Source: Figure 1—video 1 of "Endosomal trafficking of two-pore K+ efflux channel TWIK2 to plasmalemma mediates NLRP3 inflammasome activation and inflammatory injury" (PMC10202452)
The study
The authors ask where the two-pore potassium channel TWIK2 is located in mouse macrophages, and whether extracellular ATP, used to mimic tissue injury, affects its location. They also examine how this relates to potassium currents and activation of the NLRP3 inflammasome.

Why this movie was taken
It is the no-ATP control for a companion movie in which cells received 5 mM ATP. RAW 264.7 mouse macrophages were transfected with a TWIK2-GFP plasmid for 48 hr and filmed live on a confocal microscope (488 nm laser, ×63 objective), with recording starting once the cells were exposed to HBSS. Green is TWIK2-GFP; the grey image beneath is probably transmitted light, though the paper does not say. Single panel, a small cropped field labelled "Control". The printed clock runs from 0 to 168 sec; about 170 distinct frames suggest roughly 1 s between images (inferred), and many file frames are repeats. Scale bar 1 µm. No separate plasma membrane marker is mentioned for this movie.

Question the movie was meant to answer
Does the distribution of TWIK2-GFP within the cell change over about 3 min without added ATP, and if so, how?

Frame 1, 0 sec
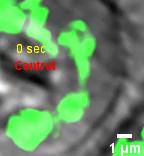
TWIK2 is a two-pore potassium channel. At the plasma membrane of a macrophage, such channels let K⁺ leak out down its gradient. From other work, extracellular ATP released by injured tissue opens P2X7, which admits Na⁺ and Ca²⁺, and the accompanying K⁺ loss is a main trigger for NLRP3 inflammasome assembly. A channel held on an internal membrane cannot carry that efflux, so moving TWIK2 to the surface could switch the pathway on. This control asks whether TWIK2-GFP redistributes by itself in HBSS without ATP.

At the start, this RAW 264.7 cell holds its detectable TWIK2-GFP in discrete bodies: rounded ones about 2-3 µm across and a branched, elongated one about 4 µm long, some joined by faint bridges. No rim of TWIK2 follows the curved boundary in the grey image that is probably the cell edge. Another TWIK2-bearing body, cut off by the margin of the field, lies beyond that boundary and probably belongs to a neighbouring cell. This pattern suggests storage in internal membranes, probably endosomes or lysosomes; in other transfected cells, sorting signals send TWIK2 to lysosomes (PMC5428834). The bodies are large for single endosomes, so they may be vesicle clusters, compartments swollen by overexpression, or channel delayed on the secretory route. The display is near saturation in the bodies and cut to zero across the cytoplasm, so a thin surface pool could be present and unseen.

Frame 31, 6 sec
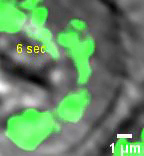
The TWIK2-bearing compartments remodel locally, but the channel stays in the same internal bodies. Over these 6 s, the faint bridge below the branched body fades to a clear gap while that body's lower end becomes blunter. Its cap also stands more apart, and faint signal beside the largest body gathers into a small bump on that body's edge. These shifts are only a few tenths of a micrometre and have no shared outward direction. The probable cell boundary stays in place and still lacks a TWIK2 rim.

Such small, uncoordinated changes fit the constant motion of endosomes and lysosomes, which in other cells are tugged by microtubule motors and form short-lived tubules and contacts. The gap and bump could mean that a tubule broke and a vesicle docked, but membranes moving through the thin confocal plane would look similar. Neither fission nor fusion is established. So far, the unstimulated cell shows internal movement without visible delivery of TWIK2 to the surface.

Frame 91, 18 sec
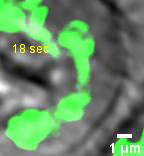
TWIK2-GFP stays in the same internal compartments over these 12 s, while their links and outlines keep fluctuating. Faint signal between the branched body and the rounded one below it returns, fades and is present again at 18 sec, so the gap noted at 6 sec was not a lasting separation. The bump on the largest body likewise disperses into weak, variable signal, which argues against reading it as a stable docking. These links could be thin tubules or brief contacts, but such weak signal may also flicker simply because it sits near the limit of detection. The rounded body keeps a short corner toward the branched body's stem, which stands out as a small projection at 14-16 sec.

The cap of the branched body remains a small oval until about 16 sec, then appears as a broader arch reaching back toward the body around a dim centre. This could be a vesicle's TWIK2-bearing membrane around an unlabelled lumen, or two neighbours touching; one moment cannot decide.

No compartment advances toward the probable cell edge, and no TWIK2 rim appears there, so the unstimulated cell still shows local membrane motion without detectable surface delivery.

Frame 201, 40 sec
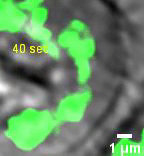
TWIK2-GFP remains in the same internal compartments, which change shape and contacts without moving outward. The rounded body below the branched one keeps its corner pointing toward the branched body's stem through this interval, drawn into a short projection at 20-22 sec and reaching slightly farther by 40 sec. Because it was already there before, it is a standing feature of this body. Such a pointed membrane could be held under tension by a motor or a tether to its neighbour, or be a small vesicle attached there.

Contacts stay unstable. Faint signal toward the stem lasts to about 26 sec, is weak at 28-38 sec and returns at 40 sec. The link to the largest body is broad at 32 sec, weakens and is broad again at 40 sec, too recently to call fusion. The tapered process beside the branched body has a waist behind its tip at about 26-38 sec, but the tip stays attached.

The cap is an oval again by 20 sec and later rests around a recurring dim pocket, probably a space between adjoining membranes rather than the lumen of one vesicle.

The probable cell edge still gains no TWIK2 rim, so 40 s in HBSS brings no detectable surface delivery.

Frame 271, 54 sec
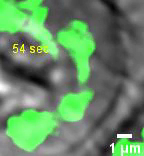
TWIK2-GFP stays in the same internal compartments for another 14 s, and their contacts loosen and re-form without outward transport. The broad link between the largest body and its rounded neighbour narrows by 42 sec and keeps weakening to about 50 sec, so it was a passing contact or overlap rather than fusion.

The neighbour's pointed corner persists and appears as a short projection by 50-54 sec as the body behind it rounds up. This could be membrane drawn into a tubule by a motor or tether, or a small vesicle pressed against it. It points toward the branched body's stem but has not clearly joined it. The waist in the tapered process also comes and goes without freeing its tip.

The cap arches over its dim pocket again around 42-48 sec, stands more apart at 50 sec, and is compact by 54 sec. A mobile vesicle or tubule touching the body would explain this. The grey image of the cell changes very little from one image to the next, so sudden jumps in focus are not the likely cause.

The probable cell edge still shows no TWIK2 rim.

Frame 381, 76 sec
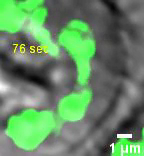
TWIK2-GFP stays in the same internal compartments through 76 sec, and they keep reshaping in place. The projection on the rounded body below the branched one persists, as it has for most of the recording, sharpening around 64 sec and ending blunter. That favours a real membrane extension or an attached vesicle over momentary flicker. It still points at the branched body's stem, but the faint signal between them comes and goes, so continuity is not shown.

The tapered process beside the branched body narrows again behind its tip at about 62-66 sec, leaving a bead-like end, and is smooth from about 70 sec. The tip never leaves, so this narrowing is reversible.

The cap alternates between a separate oval and a broader arch around a dim pocket, and is a flattened oval again at 76 sec. Repeated return to the same place suggests a vesicle or tubule tethered to the body.

No compartment approaches the probable cell edge, which still lacks a TWIK2 rim: without ATP, this motion brings no detectable surface delivery.

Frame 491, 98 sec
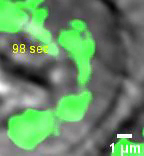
TWIK2-GFP stays in the same internal compartments through 98 sec, while two neighbours briefly make their clearest contact yet. At 80-82 sec a thin strand of signal joins the rounded body to the branched body's stem, and by 84 sec only weak signal remains. This could be a fine membrane tubule or a short-lived docking contact; it closes and opens too quickly to be lasting fusion. The strand leaves from beside the rounded body's projection, which persists throughout.

The tapered process beside the branched body is smooth until 86 sec, then narrows again just behind its tip at 90 sec and keeps a waist in most images to 98 sec, leaving a bead-like end that has hardly moved. A membrane tubule could be constricting there, as endosomal tubules do before fission in other cells. Two compartments touching end to end would look similar. Earlier waists at this site filled in without releasing the tip, and this bead has not separated either.

The cap still alternates between arch and oval and is smaller and more distinct at 98 sec without leaving the body, consistent with tethering.

None of this remodelling carries TWIK2 outward: the probable cell edge still lacks a detectable rim.

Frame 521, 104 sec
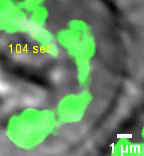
The TWIK2-bearing compartments keep reshaping without releasing a carrier. The waist in the tapered process is still there at 100 sec but has filled in by 102 sec, and the process ends in a smooth taper at 104 sec. The constriction I raised at 98 sec therefore did not lead to visible fission; a tubule that narrowed and relaxed, or a tilt through the focal plane, fits better.

The cap lengthens into an oblique band at 100 sec, arches over a dim slit at 102 sec, then broadens against the branched body by 104 sec, leaving only a small dim cleft. This swing within seconds again suggests a tethered, flexible tubule or vesicle; closer apposition does not establish fusion. The rounded body's projection blurs at 102 sec but is pointed again at 104 sec, with only faint signal toward the stem.

The probable cell edge still has no detectable TWIK2 rim, so the channel remains mainly internal without added ATP.

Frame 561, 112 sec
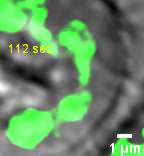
The TWIK2-bearing compartments keep exchanging contacts without sending any of the channel outward. The tapered process, nearly continuous with the large cluster beside it at 104 sec, is set off from the cluster's main body by a narrow dim cleft from about 108 sec, while still meeting its upper lobe. A dim cleft has opened at this same place many times since the start, so the process may be a separate tubule lying against the cluster rather than an outgrowth of it. Its waist returns by 112 sec without releasing the tip, again supporting reversible narrowing over fission.

The cap separates again as its cleft widens, leaving a small oval and a faint side arm, so the close apposition at 104 sec was not fusion. Between the largest body and its rounded neighbour, faint signal forms a thin strand about 1 µm long at 110-112 sec. Similar strands have hung at this site on and off since the start, which suggests a fine tubule or small vesicle that stays nearby. The neighbour's projection becomes blunter, with a gap below the stem.

The probable cell edge still shows no TWIK2 rim.

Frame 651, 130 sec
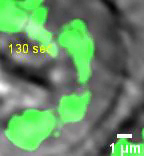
The TWIK2-bearing compartments draw closer together and partly separate again, still without moving outward. The cap lengthens into an oblique band at 114-118 sec, arches around a dim pocket at 120 sec, and settles against the branched body until the pocket is almost filled at 126 sec. A thin dim seam is back at 130 sec, so even this close apposition probably did not mix the two compartments; a tethered vesicle or tubule folding against its neighbour still fits best.

The fine strand beside the largest body ends in a tiny bead at 116-118 and 124 sec and again at 130 sec, when the signal leading to it fades. A similar bead was present there around 84-90 sec. This could be a small vesicle lingering beside the body or the swollen tip of a tubule. The strand and bead have repeatedly faded and returned, so fission is unproven, and the bead stays beside its neighbours.

The rounded body's projection sharpens toward the stem without clearly joining it. The probable cell edge still shows no TWIK2 rim.

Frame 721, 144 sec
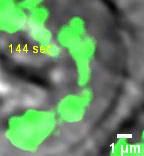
The TWIK2-bearing compartments reshape and change contacts, but still send nothing outward. The rounded body's projection, blunt at 136 sec, becomes a bent finger nearly 1 µm long with a slight neck by 144 sec, as the body behind it rounds up. Its tip advances only about 0.1 µm, so the finger is set off mainly by narrowing at its base. It ends almost against the branched body's stem. Membrane held by a motor or by a contact with the stem while the body draws back could do this, but an attached vesicle would look similar, and a thin gap leaves their continuity unproven.

The cap's seam gives way to an open notch on one side, and by 144 sec the cap is an upright knob broadly joined to the branched body's left lobe. For most of the recording a seam returned here within seconds. The cap may be a lobe of that body rather than a separate tethered vesicle, or it may now be pressed against it more closely.

The tiny bead blurs into a strand, reappears at 138 sec and fades again, which weakens the pinching-off reading. The tapered process narrows again behind its tip without releasing it. The probable cell edge still lacks a TWIK2 rim.

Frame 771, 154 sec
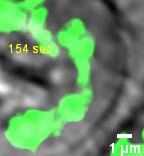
The TWIK2-bearing compartments again form a nearly continuous chain inside the cell rather than moving toward its edge. The rounded body's finger broadens, bends and shortens to a point before signal bridges it to the branched body's stem at 154 sec. The bridge is about as strong as the strand seen at 80-82 sec, which was lost by 84 sec. It is dimmer than either body and has only just appeared, so it could be a thin membrane neck, a docking contact or overlap within the optical section; fusion is not shown.

On the other side, signal between this body and the largest one strengthens at 146 sec, thins again, and by 154 sec is a broad bridge around a small dim pocket. Similar links here have dissolved within seconds.

The cap stays joined to the branched body as a knob while its side notch opens at 148 sec and is reduced to a small pocket by 154 sec. The tapered process loses its waist without releasing its tip, again fitting reversible remodelling. The probable cell edge still lacks a TWIK2 rim.

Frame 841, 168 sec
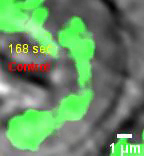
Over the last 14 s, the TWIK2-bearing compartments loosen and remake their contacts, and the channel ends the recording in the same internal bodies. The bridge from the rounded body to the branched body's stem opens into a gap by 158-160 sec, so the contact at 154 sec was not lasting fusion; signal then builds again and by 168 sec is nearly as strong as that bridge. The link to the largest body thins around 160 sec, is broad again by 162 sec and stays broad to the end, its strongest sustained contact in the recording. The tapered process narrows behind its tip at 158 sec and smooths again without releasing it, and the cap remains a joined knob while its side pocket reopens as a notch.

Across 168 s in HBSS, this cell shows endosome- or lysosome-like motion without net outward transport: the centres of the three main bodies stay within about 0.15 µm of their starting points, and no TWIK2 rim appears at the probable cell edge. Motion and handling alone therefore did not visibly redistribute the channel, giving the ATP movie its baseline. This is one cell without a membrane marker. Near-saturated bodies and a background cut to zero could hide a small surface pool or slow exchange.

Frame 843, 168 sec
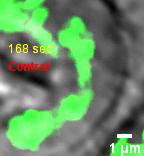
The TWIK2-bearing compartments show no change here because the clock still reads 168 sec: this is the same moment shown again, so their stillness does not mean that membrane motion stopped. The final state stands as described, with TWIK2-GFP in the same internal bodies, renewed signal between the rounded body and the branched body's stem, a broad link to the largest body, and no detectable TWIK2 rim at the probable cell edge.

The recording therefore ends with those two contacts unresolved. Earlier contacts at the stem dissolved within seconds, so that one is probably passing too. The link to the largest body had held for about 6 s, longer than usual for so strong a signal, but the movie cannot show whether it lasted or led to fusion.

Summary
TWIK2 can drive K⁺ efflux, which promotes NLRP3 activation, only when it sits in the plasma membrane; channel held in internal membranes is a reserve that cannot. In this unstimulated macrophage, TWIK2-GFP occupies large internal bodies from 0 to 168 sec. They are probably endosomes or lysosomes, or clusters of them, perhaps enlarged by overexpression; in other transfected cells TWIK2 is sorted to lysosomes (PMC5428834). The centres of the three main bodies stay within about 0.15 µm, while edges and contacts change from one image to the next, 2 s apart. The rounded body carries a corner or short projection toward the branched body's stem through most of the recording, a bent finger at 144 sec. Signal bridges them at 80-82 and 154 sec, is lost within a few seconds each time, and is building again at 168 sec. The link to the largest body comes and goes, then is strongest and sustained from 162 sec. The cap, often set off by a dim seam until about 130 sec, becomes a knob broadly joined to the branched body and stays so. The tapered process narrows and relaxes repeatedly from early on. No fission or fusion is established, and no compartment travels to the probable cell edge.

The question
Without added ATP, TWIK2-GFP does not visibly redistribute over 168 s. The same bodies hold the channel at 0, 40, 104, 144 and 168 sec; only their shapes and contacts change, and the probable cell edge stays put and never gains a TWIK2 rim. The companion ATP movie, shown in the same way, has TWIK2-GFP advancing about 2 µm outward while most internal signal shrinks, so changes of that size would have been seen here. The answer is clear for large-scale redistribution in this cell, but only partial for surface delivery. There is no membrane marker, only one cropped cell in one optical plane, near-saturated bodies, and a background cut to zero, so a thin surface pool or balanced exchange could be missed. Potassium currents need separate recordings.

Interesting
1. The bodies remodel constantly yet stay anchored. They could be tethered to the cytoskeleton or to each other, or too swollen to travel. I am confident of the confinement, not its cause. Depolymerising microtubules or actin, and tracking endogenously tagged TWIK2, would separate these.

2. Neighbouring bodies repeatedly make and lose contact at the same sites (80-84 and 154-160 sec at the stem). Link strength is nearly unrelated between images 2 s apart, so contacts are faster than the sampling, or partly flicker of weak signal near the display's cut-off. The grey image changes smoothly, which argues against sudden focus jumps. Brief "kiss-and-run" exchange and mere touching both remain possible. Photoactivating TWIK2 in one body, with faster volumetric imaging, would show whether channel passes across.

3. The rounded body's projection persists and the tapered process narrows repeatedly without releasing its tip. These may be membrane tubules pulled by motors whose fission is stalled or rare. My confidence is low to moderate. Super-resolution imaging with Rab, LAMP1 and sorting-nexin markers, plus dynein or kinesin inhibition, would test this.

